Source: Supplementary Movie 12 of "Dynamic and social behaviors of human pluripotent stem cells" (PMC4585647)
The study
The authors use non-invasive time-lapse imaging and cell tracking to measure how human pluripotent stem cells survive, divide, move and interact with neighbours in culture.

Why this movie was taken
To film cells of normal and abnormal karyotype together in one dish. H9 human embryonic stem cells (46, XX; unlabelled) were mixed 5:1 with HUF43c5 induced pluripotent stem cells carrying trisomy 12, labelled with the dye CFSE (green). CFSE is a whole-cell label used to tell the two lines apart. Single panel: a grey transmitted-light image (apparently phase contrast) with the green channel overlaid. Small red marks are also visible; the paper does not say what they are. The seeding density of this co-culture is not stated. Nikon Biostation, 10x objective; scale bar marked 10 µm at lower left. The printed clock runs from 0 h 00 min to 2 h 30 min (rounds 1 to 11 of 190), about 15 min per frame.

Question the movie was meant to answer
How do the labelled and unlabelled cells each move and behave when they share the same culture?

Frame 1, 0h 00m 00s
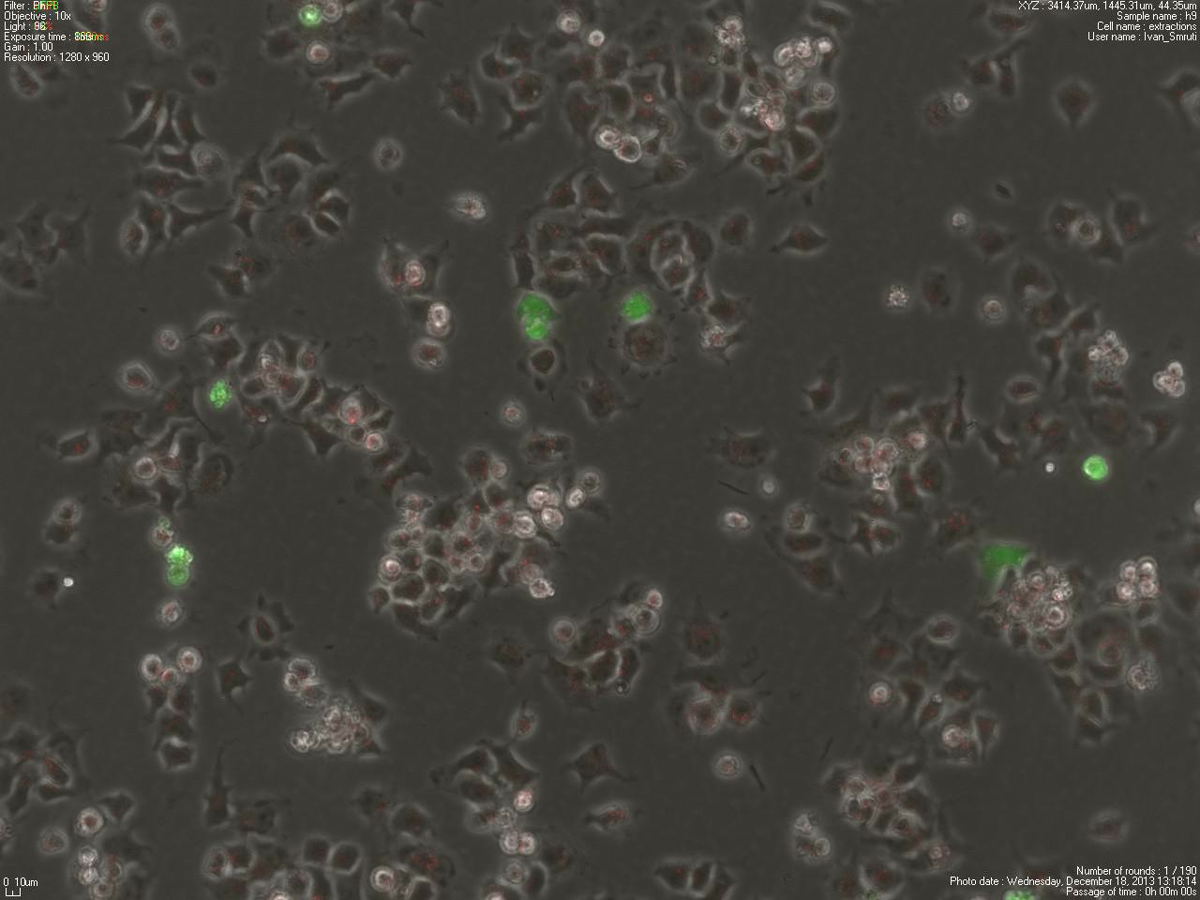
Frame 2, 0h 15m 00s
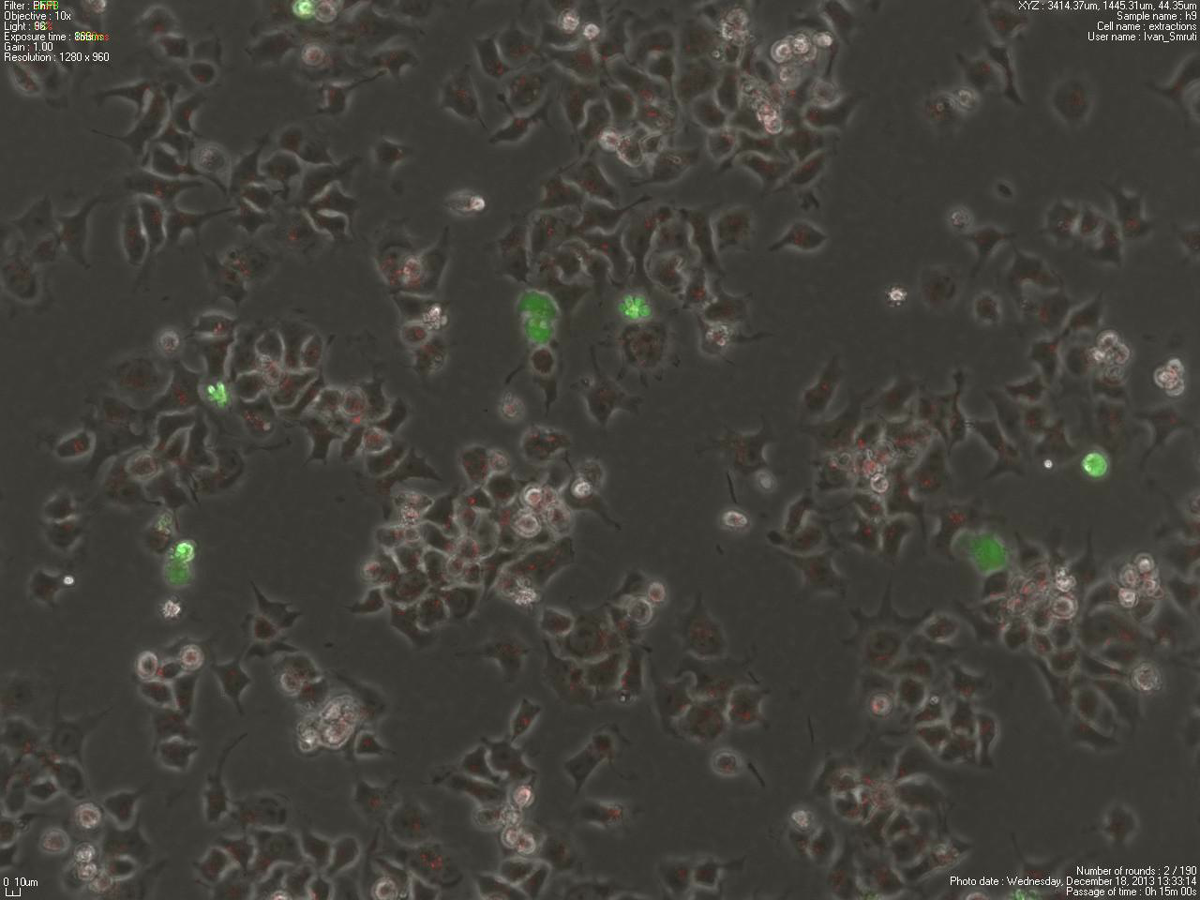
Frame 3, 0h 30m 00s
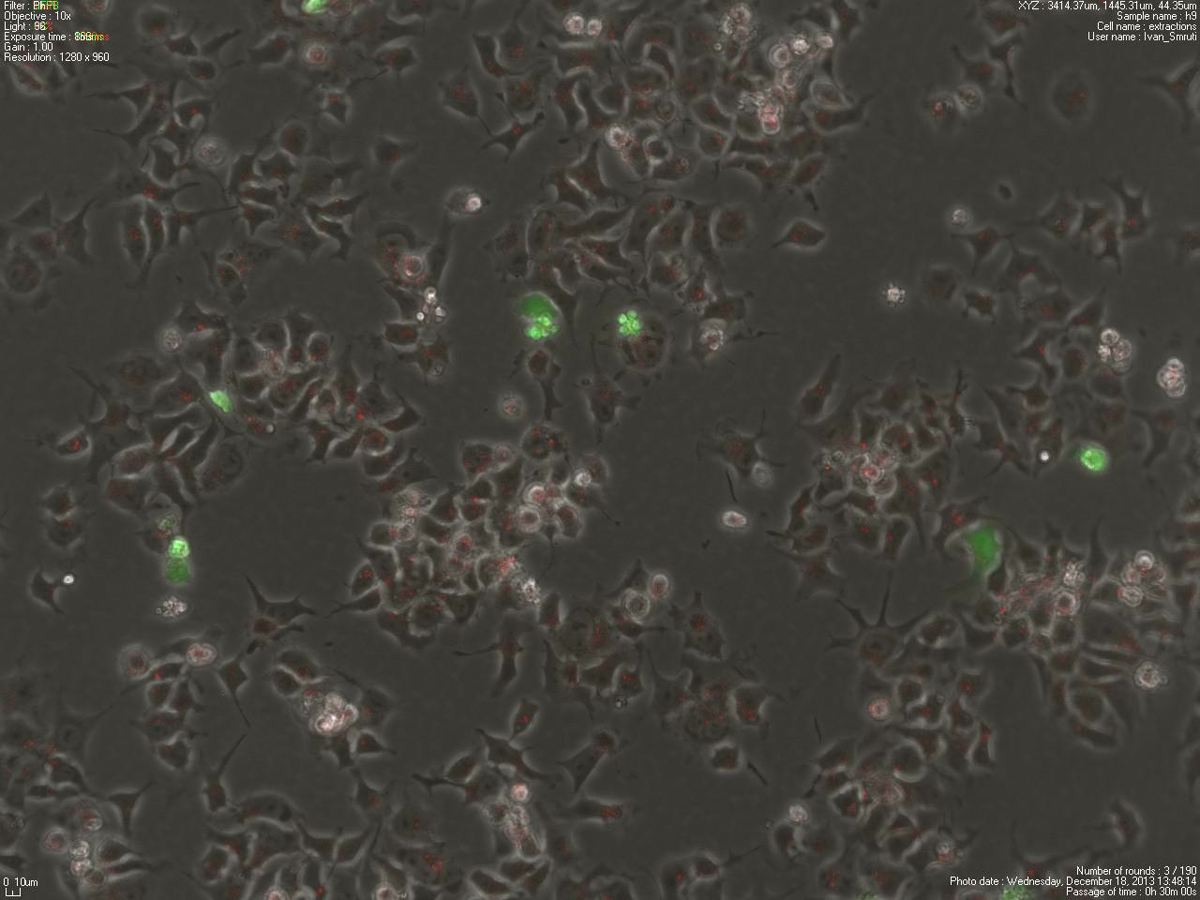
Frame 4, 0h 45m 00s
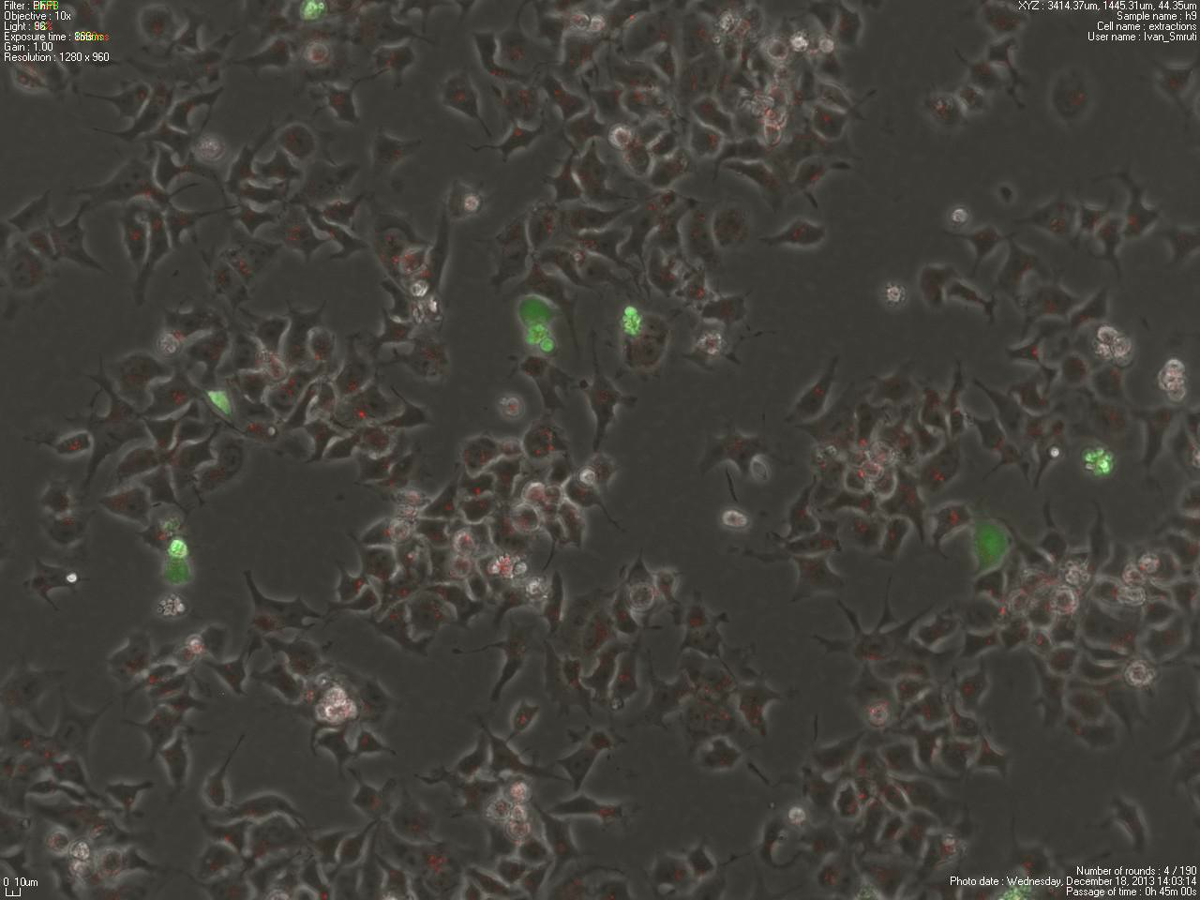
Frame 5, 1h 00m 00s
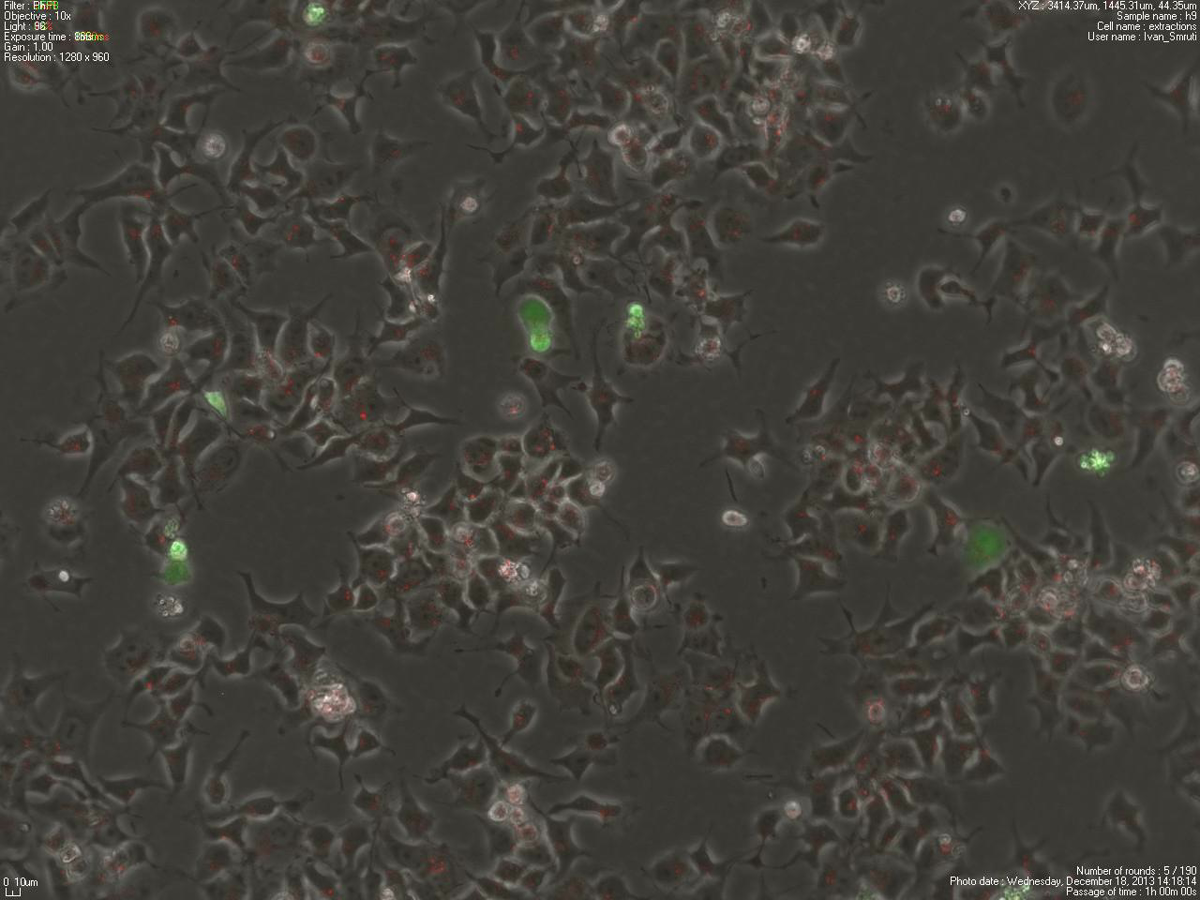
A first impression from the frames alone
CFSE fades steeply within 2.5 h in compact and spread cells alike. Frames: every labelled cell dims, and those that stay compact or lobed dim strongly too; my earlier overlay estimates put the remainder at roughly 15 to 50% of the start. Knowledge: protein-bound CFSE normally persists for days and is halved by division, but no labelled division is evident here. Thinning cannot explain loss in compact cells. Inference: bleaching, with leakage from damaged cells, is most likely. If so, trisomic cells could become indistinguishable from H9 early in a 190-round recording, and the light dose may itself affect labelled cells.

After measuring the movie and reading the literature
Green cell label fades within 2.5 hours
In one film, eight of nine green-dyed bodies, living and dying, lost about half to nearly all of their displayed brightness within two and a half hours, most likely because the imaging light bleached the dye.

The tests that would settle the cause, an unexposed labelled field and raw fluorescence, are not available, so cause stays inferred.

The fading itself is real. Eight of nine followed green objects dim and one does not. For the six bright objects fully in view, fixed-window sums with local background end at 16 to 51% of the start, matching the first reader's estimate. Equivalent windows over unlabelled cells give only a few per cent of the labelled signal. Discs inside cells agree: a living spread cell keeps 32%, a living lobe 29%, an apoptotic body 22%.

Three results narrow the claim. Many 'compact' cells are dying: one blebs from the second frame, the isolated cell breaks up by one hour, the left-patch cell shrinks to a bright remnant. So compactness alone does not exclude leakage. Second, a faint but clearly green body keeps 93% of its signal. Third, brightness is flat at first and then falls almost linearly, which simple bleaching does not do.

Still, bleaching fits best. Living regions fade at rates lying between those of different dying bodies, so death does not set the rate. Grey background, red overlay and focus do not fall. A single display change should have dimmed the faint body as well, and did not. In the paper's other CFSE film the signal shows no net loss at frame 32, then fades to about a tenth, so early loss is not inevitable with this dye. That comparison is weak: the film flickers, has no clock, and its light dose is unknown. The faint body may be autofluorescent debris, and quenching may explain the flat start; neither was tested.

The consequence for the paper looks smaller than suggested. Speeds in Fig 7f cover 1.7 h, when about half the summed signal remained, and living labelled cells can still be seen at 2.5 h. Later rounds are not in the file, so loss of identity there is untested. Light harm is untested too: unlabelled cells also bleb here.

The paper does not discuss fading, though Fig 5a shows weaker dye at 12 and 24 h. Bleaching in time-lapse is widely known. This is a technical caveat about one film, not a biological finding.

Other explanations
1. Green-channel display scaling, offset subtraction or lamp decline (~15%). For: flat start, near-linear fall; Movie 7 flickers (frame-to-frame log SD 0.29), so display values there do not follow dye amount. Against: a single gain or offset change should hit the faint body at least as hard, yet it keeps 0.93 while others keep 0.16-0.51. A steady red overlay does not exclude it, since red may be scaled separately.
2. Dye loss after labelling, or leakage from damaged cells (~17% as main cause; a likely contributor in dying cells). For: steepest late slopes, about -0.20 per frame, in two dying bodies; objects lose different amounts; the faint body is spared. Against: two other rounded or blebbing bodies have the shallowest slopes (-0.09, -0.14) and three living regions are intermediate (-0.15 to -0.18), so death does not sort the rates. Unbound-dye efflux should also be fastest at first.
3. Thinning by spreading (<3% as sole cause): fixed-window sums fall too.
4. Division: no labelled division seen in the enlarged objects.
5. Defocus: phase sharpness does not fall; fluorescence focus was not measured separately.

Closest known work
Nearest opened: PMC7871415 (opened in part): bleaching of labels in time-lapse is a widely known problem, with single or double exponential decay. Same general phenomenon; differs in being a correction tool, not CFSE or stem cells. What is left is only a measured fading curve for this one film, with a flat start. 
PMC7718758 (opened in part): cumulative light dose governs growth effects, bleaching measured against dose; yeast, fluorescent proteins. PMC4768090 (opened in part): labels and light can alter cells; no CFSE passage found. PMC6446909 (opened in part): division-dye toxicity in lymphocytes. Abstract only: PMC3584473, FITC versus Alexa 568 photostability; PMC4110749, normal versus abnormal hESC time-lapse.

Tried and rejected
Faint body as mere noise: rejected, it is far above unlabelled controls; my earlier statement that it was near noise was wrong. Green overlay saturation as cause of the early plateau: no histogram pile-up. Whole-picture dimming: background and red do not fall. Death as sorter of fade rate: dying bodies have both fastest and slowest slopes. Single exponential: poor fit. Exposure values per colour: header illegible. Movie 7 as a clean bleach rate: flicker and no clock; its frame interval could not be fixed from Fig 5a. Literature searches for CFSE bleaching in live imaging: no direct match.

